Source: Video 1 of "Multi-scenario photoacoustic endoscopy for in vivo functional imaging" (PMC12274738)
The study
The authors build a capsule-sized photoacoustic endoscope (5.5 mm wide, 16 mm long) with interchangeable front, oblique and side views, and test it in living animals and in human mouths. Laser pulses absorbed by haemoglobin produce ultrasound, so blood vessels are imaged without any label.

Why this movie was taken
It is part of the in vivo test of the side-view probe in the rectum of female Sprague-Dawley rats, with coupling gel and water in the rectum. The probe was advanced by hand from the anal verge inwards, over about 2 cm. After a title card, a single view shows the vessels of the rectal wall in a circular field about 2 mm across (it looks oval in the frames). The colour scale is not explained; black to red to yellow-white is probably increasing photoacoustic signal. Imaging speed is given as 6 frames per second; a clock in seconds is printed and reads 52.19 s at the end. Shifts of the whole picture may come from probe or bowel movement.

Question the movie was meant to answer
What do the blood vessels of the rectal wall look like at successive distances from the anus, and does their pattern differ along the way?

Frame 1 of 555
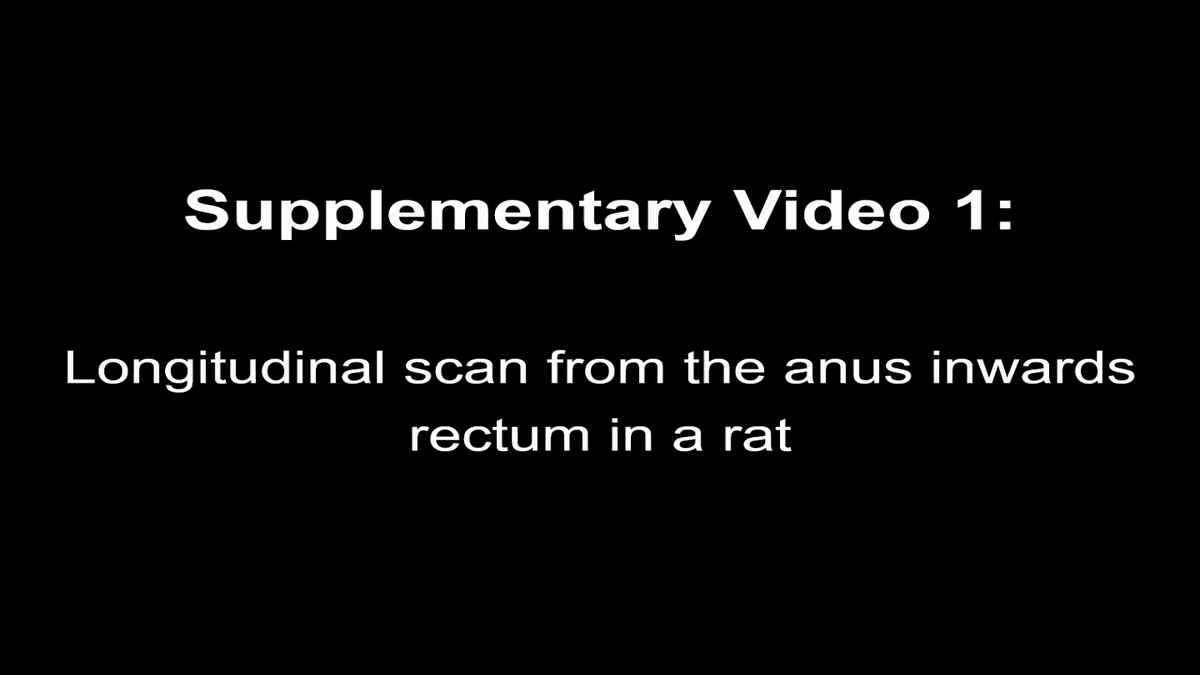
The rat rectum is a muscular tube whose inner wall is fed and drained by layered vessels. In mammalian large bowel, arteries pierce the muscle and branch in the submucosa, then send arterioles into the mucosa. There, capillaries form a honeycomb around the mouths of the crypts, the glands that absorb water and salt and secrete mucus, and venules carry the blood back to submucosal veins. Near the anus, the crypt-bearing columnar lining gives way to stratified squamous epithelium, and supply and drainage pass from cranial (mesenteric, portal) to caudal (pudendal, systemic) rectal vessels, which interconnect. A change in vascular pattern along the tube would therefore be reasonable to expect.

The red cells supply the contrast: their haemoglobin absorbs each laser pulse, warms and expands slightly, and emits ultrasound. The signal thus maps where blood lies; by itself it does not report flow or oxygenation. Because the probe advances from the anal verge inwards, successive views will sample different stretches of wall, so a changing pattern will mainly mean a new place rather than vessels remodelling.

No tissue is visible yet. The title card only announces the anus-to-rectum scan, so the state of the vessels cannot be judged.

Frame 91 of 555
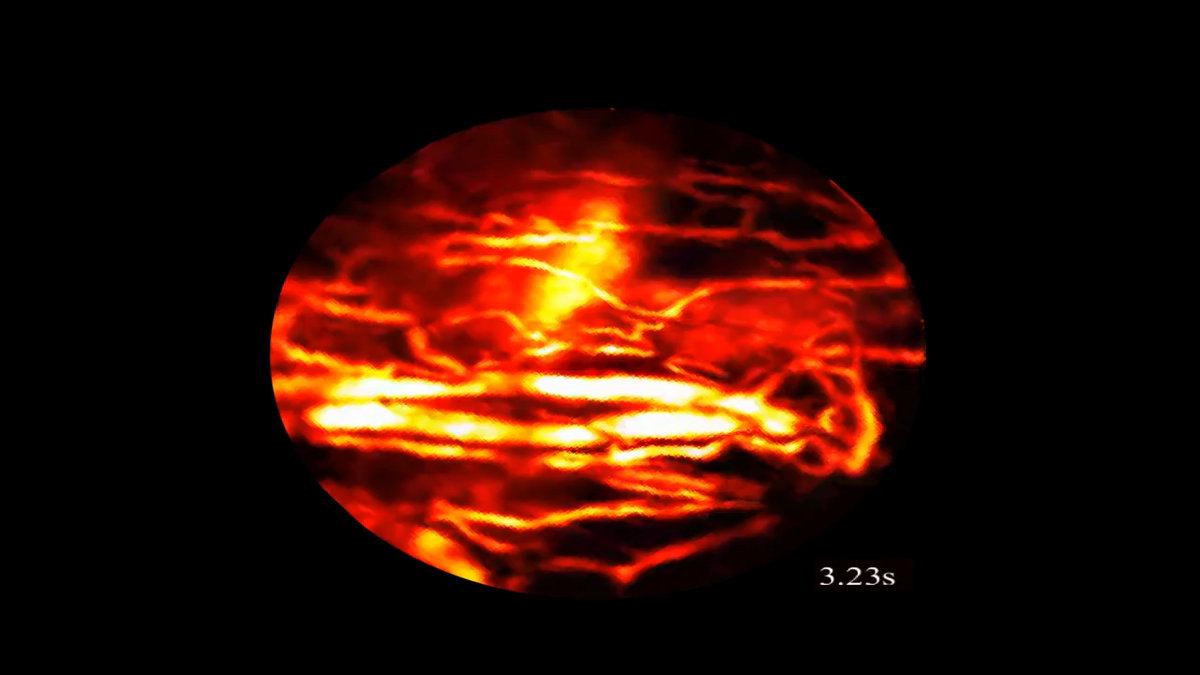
The wall near the anal verge is carried by a dense, strongly directional set of blood-filled vessels. At 3.23 s, several thick trunks run side by side. They are roughly 0.1 mm wide, though their saturated signal may exaggerate this, and it fits large-calibre, blood-rich vessels, probably submucosal veins or artery–vein pairs. The photoacoustic signal alone cannot separate arteries from veins.

Thinner vessels run mostly the same way but bend and branch between the trunks. Such waviness could give slack for a wall that stretches during defecation, although folding around the probe would also produce it. At one end the trunks approach a tangle of curved, looping vessels, perhaps a connecting plexus. The same tangle is present in the only earlier view, at 0.00 s, about 0.2 mm nearer the trunks' side of the field, so the probe has made no clear inward progress during the 3 s that are not shown.

No regular honeycomb around crypts is resolved, which would suit the squamous-lined anal canal, but capillaries may simply be too fine or out of focus. The diffuse patch could be unresolved capillary blood or deeper vessels.

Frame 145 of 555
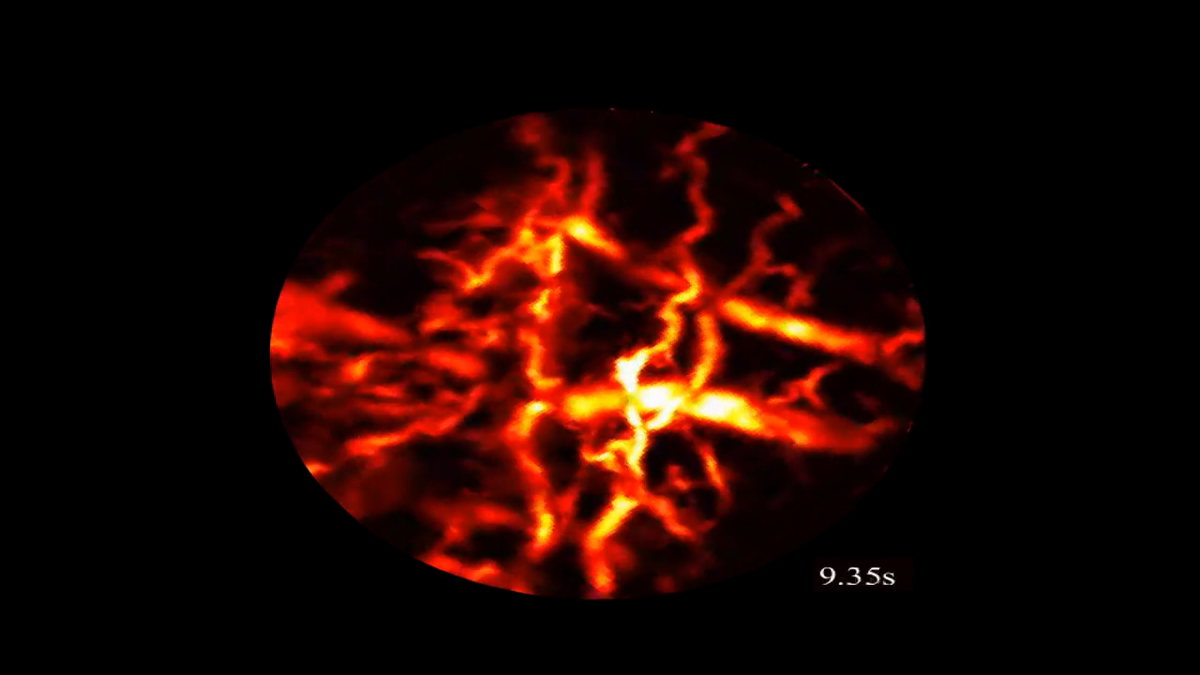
The longitudinal anal vessels give way to a cross-linked network as the probe moves inward. Because the tissue slides along the trunks' own direction, those trunks run along the gut axis. Their inner ends break into curling branches that converge on a vessel running across the axis, so the tangle noted earlier does look like a connecting plexus. By 7.31 s this crosswise vessel stands out as a boundary. It may mark the anorectal junction, where caudal and cranial supplies meet, but no epithelium is visible to confirm that.

Beyond it, fewer thick trunks continue inward, bridged by wavy circumferential vessels with wide gaps between. At 9.35 s narrow vessels cross a thick trunk, suggesting superficial branches over a deeper submucosal vessel, although a flat projection cannot prove their depth or which crossings are junctions. Such cross-links could keep blood moving when distension compresses one route. The trunks' fading as they leave the centre probably reflects focus or coupling, not emptying.

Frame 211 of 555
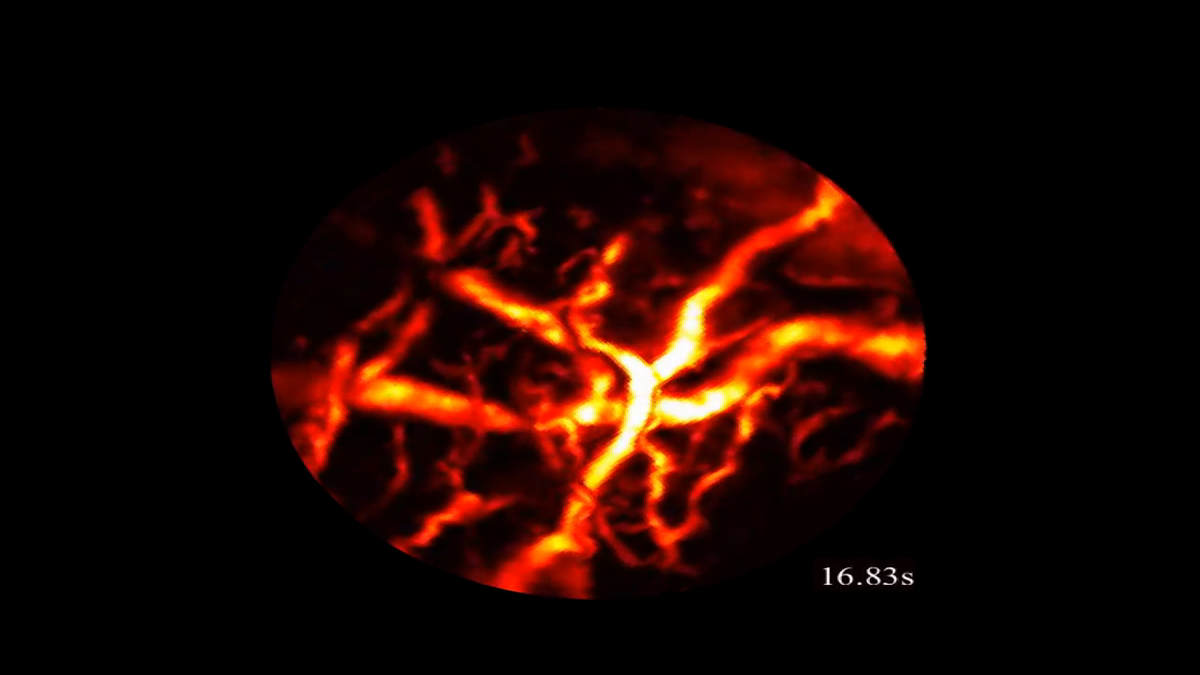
Deeper in, the cross-linked network opens into a sparser, tree-like pattern in which a few large vessels meet at a hub. The two axial trunks seen at 9.35 s continue inward and draw together, and by 16.83 s two thick vessels diverge beyond the hub. The whole pattern slides anally, so this is new wall rather than remodelling. Such convergence would suit submucosal collecting veins or paired arteries and veins, but flow direction is unknown.

A curved vessel about 0.1 mm wide links alongside one trunk and sweeps across the other. Narrow dark gaps beside it suggest that it passes over the second trunk at a shallower depth, possibly shadowing it, so not every contact at the hub need be a true junction. Thin, winding branches fill the spaces nearby, probably mucosal supply or drainage.

The strongest signal stays near the field centre while different segments pass through, supporting the earlier focus explanation for the fading trunks.

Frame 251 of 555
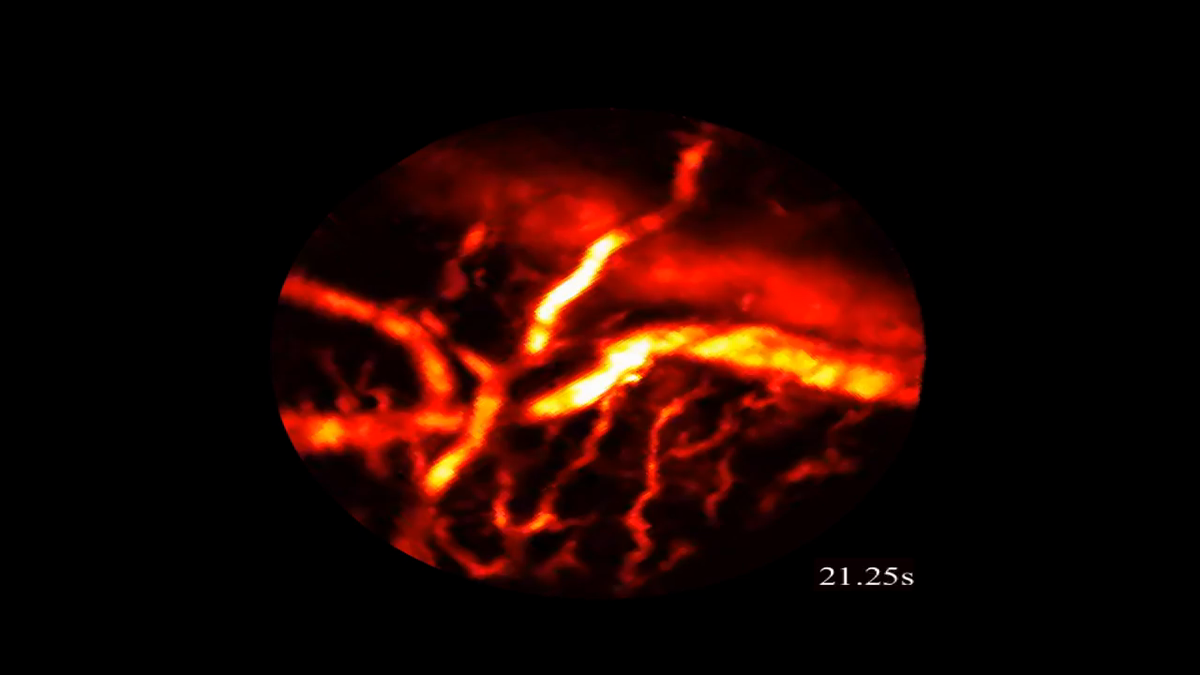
The wall a little farther inward seems to be served by two overlapping routes rather than one tree. The hub slides anally by roughly 0.4 mm, mostly after 19 s, keeping much the same layout, so this is probe advance, not remodelling. From 17.51 to 19.04 s the crossing vessel lines up with one diverging vessel, while the other continues the axial trunk. The dark gaps beside the crossing vessel travel with it and persist at 21.25 s. My earlier "hub" is thus probably partly an overlap at different depths, though shadowing or fading could hide real links.

From the inward trunk, thin, winding branches leave on one side and run mostly across the gut axis; two join in a loop. They probably link a submucosal trunk with the mucosa, the loop offering an alternative path.

The broadening diffuse band could be deeper, defocused vessels or unresolved capillaries, so it does not establish congestion.

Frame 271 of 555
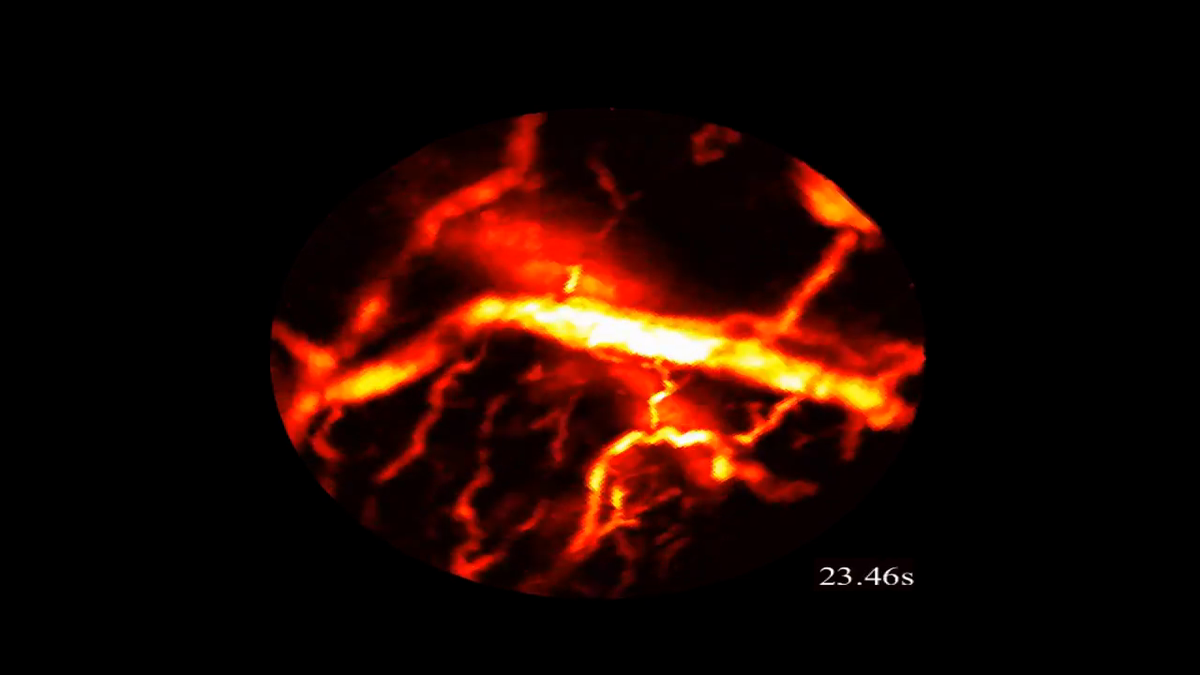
The wall beyond the crossing seems to be served by one main axial trunk that gives off side loops on both flanks. While the tissue is nearly still from 22.10 to 22.78 s, the crossing vessel becomes continuous and the trunk's signal reaches almost up to it. The wide breaks I used to argue for overlap were therefore partly lost signal, and a true junction at the hub remains possible. A rapid anal slide of roughly 0.3 mm in the 0.34 s after 23.12 s then exposes new wall.

By 23.46 s, a thin, zigzag branch joins the trunk to an arched vessel, which a second link seems to rejoin farther inward. The arch bears fine twigs, suggesting a small arcade that spreads blood to, or gathers it from, a mucosal patch and offers a bypass if one link is compressed. On the trunk's other side, a straighter branch leads toward another large vessel.

The arch and trunk brighten as they near the field centre, so better focus is likelier than vessel filling.

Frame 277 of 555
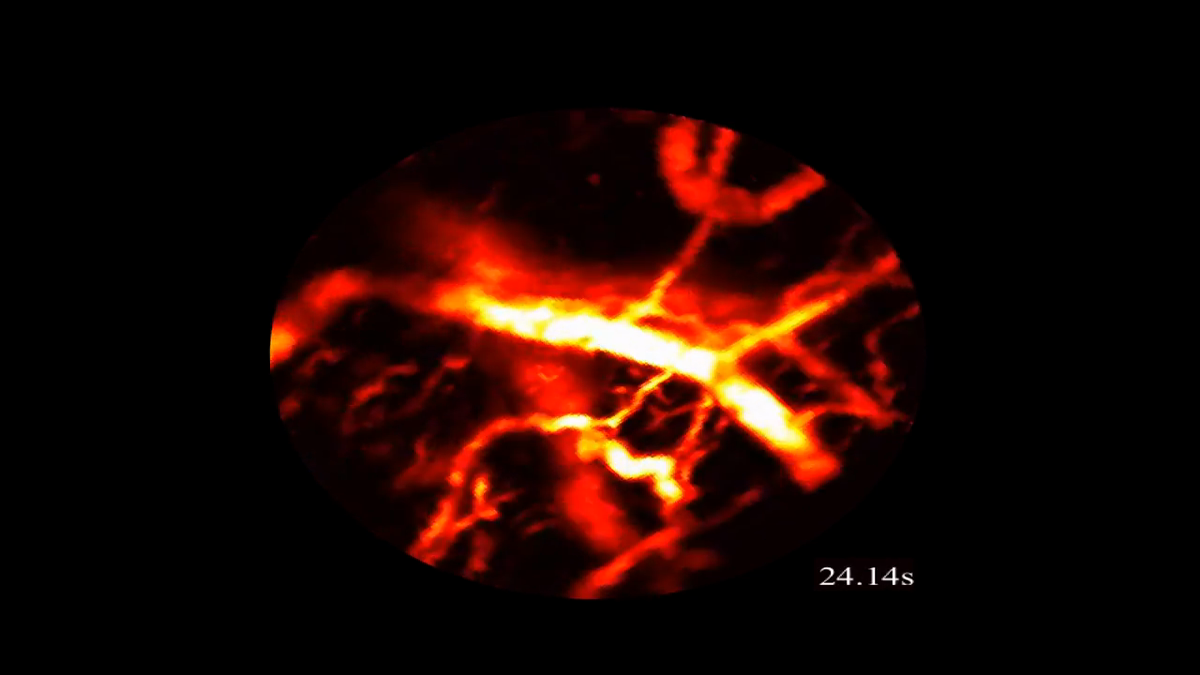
The wall just inward of the arch is served by a ladder of side loops hung between larger vessels, giving blood several ways round any one segment. As the tissue slides anally by about 0.4 mm, fastest before 23.63 s, the second link seen earlier is confirmed: it joins trunk to arch. Beyond it the arch becomes stout and winding, and thin twigs run from its inner end back toward the trunk, enclosing small meshes. This strengthens the arcade reading, though a flat projection cannot show which contacts are open junctions. The original zigzag link fades, probably out of focus.

On the other flank, the straight branch runs to the outside of a thick, U-shaped vessel, perhaps a collecting vein. Farther inward, a larger branch angles off the trunk with a fainter companion, possibly an artery–vein pair. The dim gap across the trunk there mostly holds its place while tissue slides past, so it does not show one vessel crossing another.

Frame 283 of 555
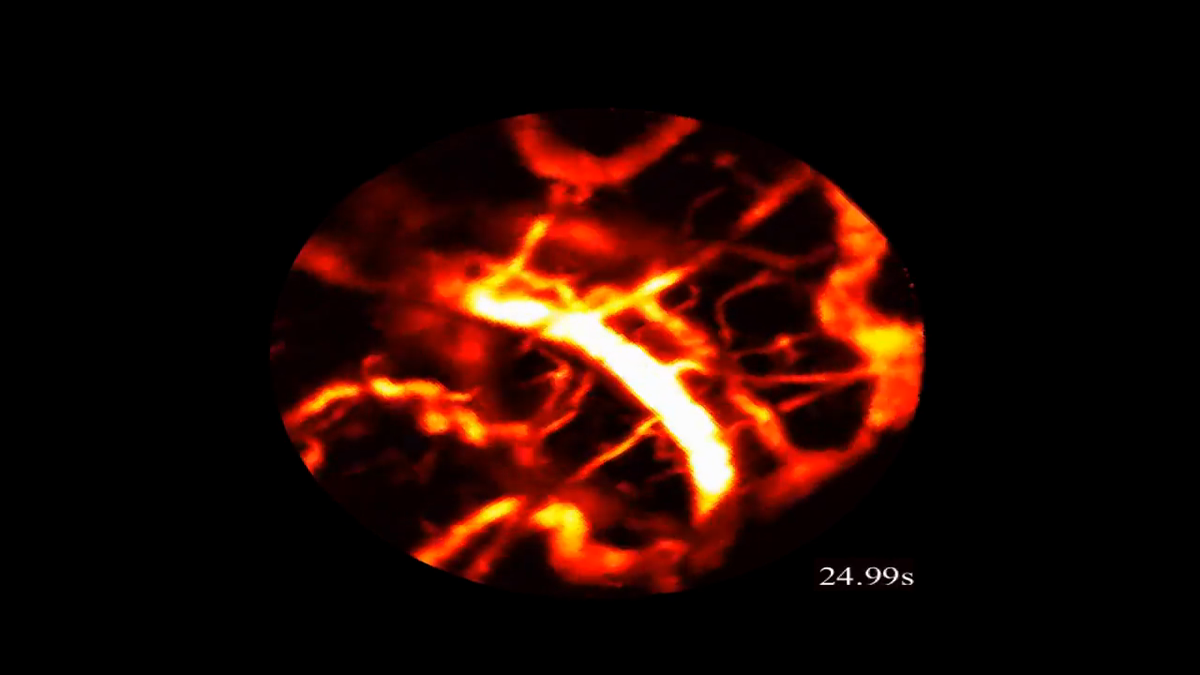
Deeper in, the ladder of side loops now spans from the trunk to a second large vessel, so the wall here seems to be shared between two main routes rather than one. The wall slides anally by about 0.4 mm, and from 24.48 s a stout, winding vessel, thicker than the trunk, enters from the inward side; its calibre and waviness suggest a submucosal vein. Thin branches reach toward it across dark spaces. A narrower vessel leaves the oblique branch, runs beside the trunk and, by 24.99 s, appears to meet an extension of the winding vessel, outlining a wide mesh.

The trunk bends away from the gut axis and gives another thin link toward winding vessels on the arch side. Its dim gap has closed by 24.31 s, supporting lost signal. The link to the U-shaped vessel likewise breaks, then looks whole at 24.65 s, too erratic to indicate stopped flow. The oblique branch's companion is no longer distinct, weakening my artery–vein pair suggestion there.

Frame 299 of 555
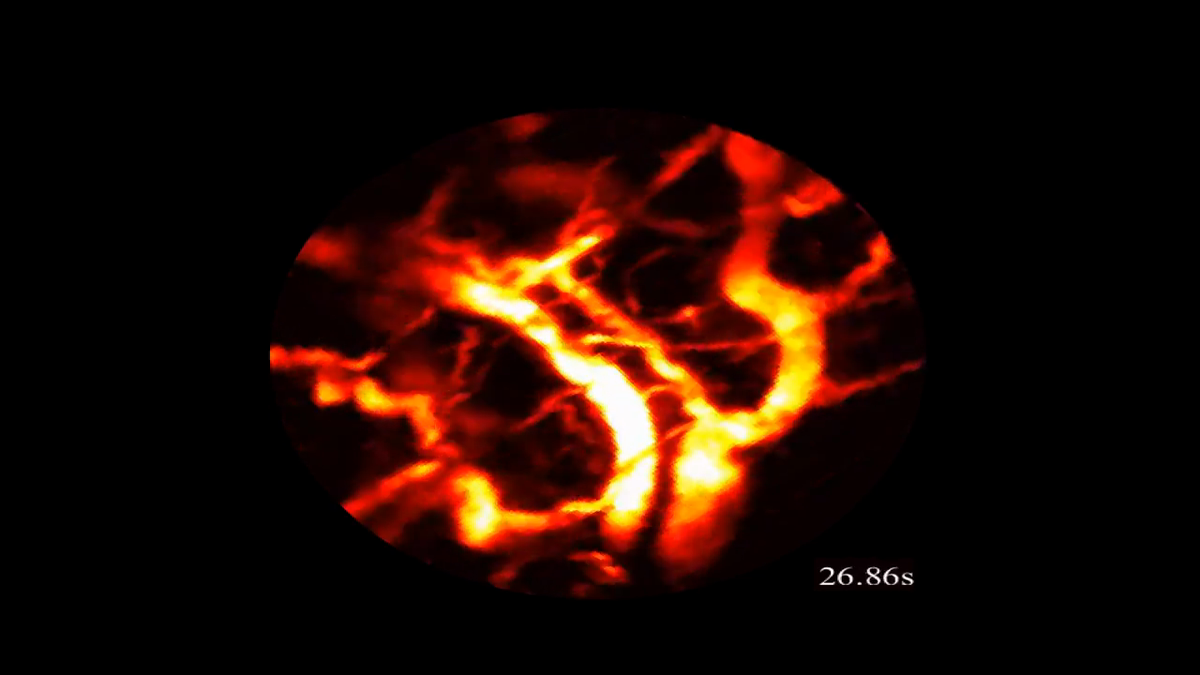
The wall's two large routes now run side by side, with several links between them, so they may be an artery and its vein rather than the two alternative supplies I suggested. The winding vessel curves back and meets both the narrower companion vessel and a stout segment alongside the trunk, across a narrow dark gap. This contact persists through 26.86 s, which strengthens the wide-mesh reading. On the arch side, another winding vessel reaches the trunk's inner end, and a thin vessel crosses the trunk obliquely toward the stout segment, with a dark edge suggesting it lies shallower. Two branches also leave the winding vessel inward.

The tissue slides anally until 25.50 s, returns by 26.18 s, then slides anally again, about 0.25 mm net. Breathing, bowel movement or the hand could each cause one such reversal. The meeting point brightens, dims and rebrightens with position, so focus explains its signal better than pulsing blood volume.

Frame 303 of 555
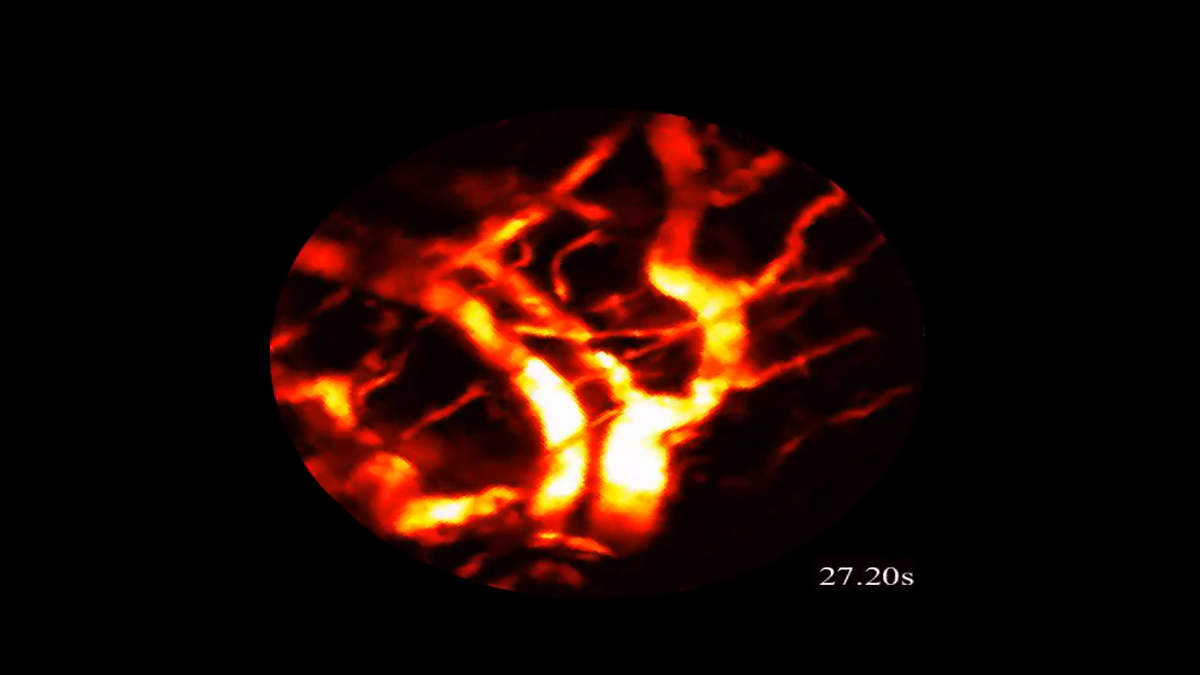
The winding vessel now looks like a collector for the wall on both its flanks, which strengthens the reading of it as a submucosal vein. As the tissue slides anally by about 0.2 mm between 26.86 and 27.20 s, several thin branches are seen fanning inward from its bends. On the anal side, two fine vessels meet at its edge, where one was clear before. Such convergence would suit venules draining mucosa, although arterial branches could look the same.

The narrow gap between trunk and stout segment travels with them, as does the thin vessel crossing the trunk, so these are probably lasting features of the wall; an artery–vein pair remains possible.

The stout segment saturates while the winding vessel's lower limb dims and looks narrower. Within 0.34 s, changing focus or wall tilt is likelier than smooth-muscle constriction, though brief compression cannot be excluded. Farther inward lie only faint fragments, so sparse vessels or poor coupling both remain possible.

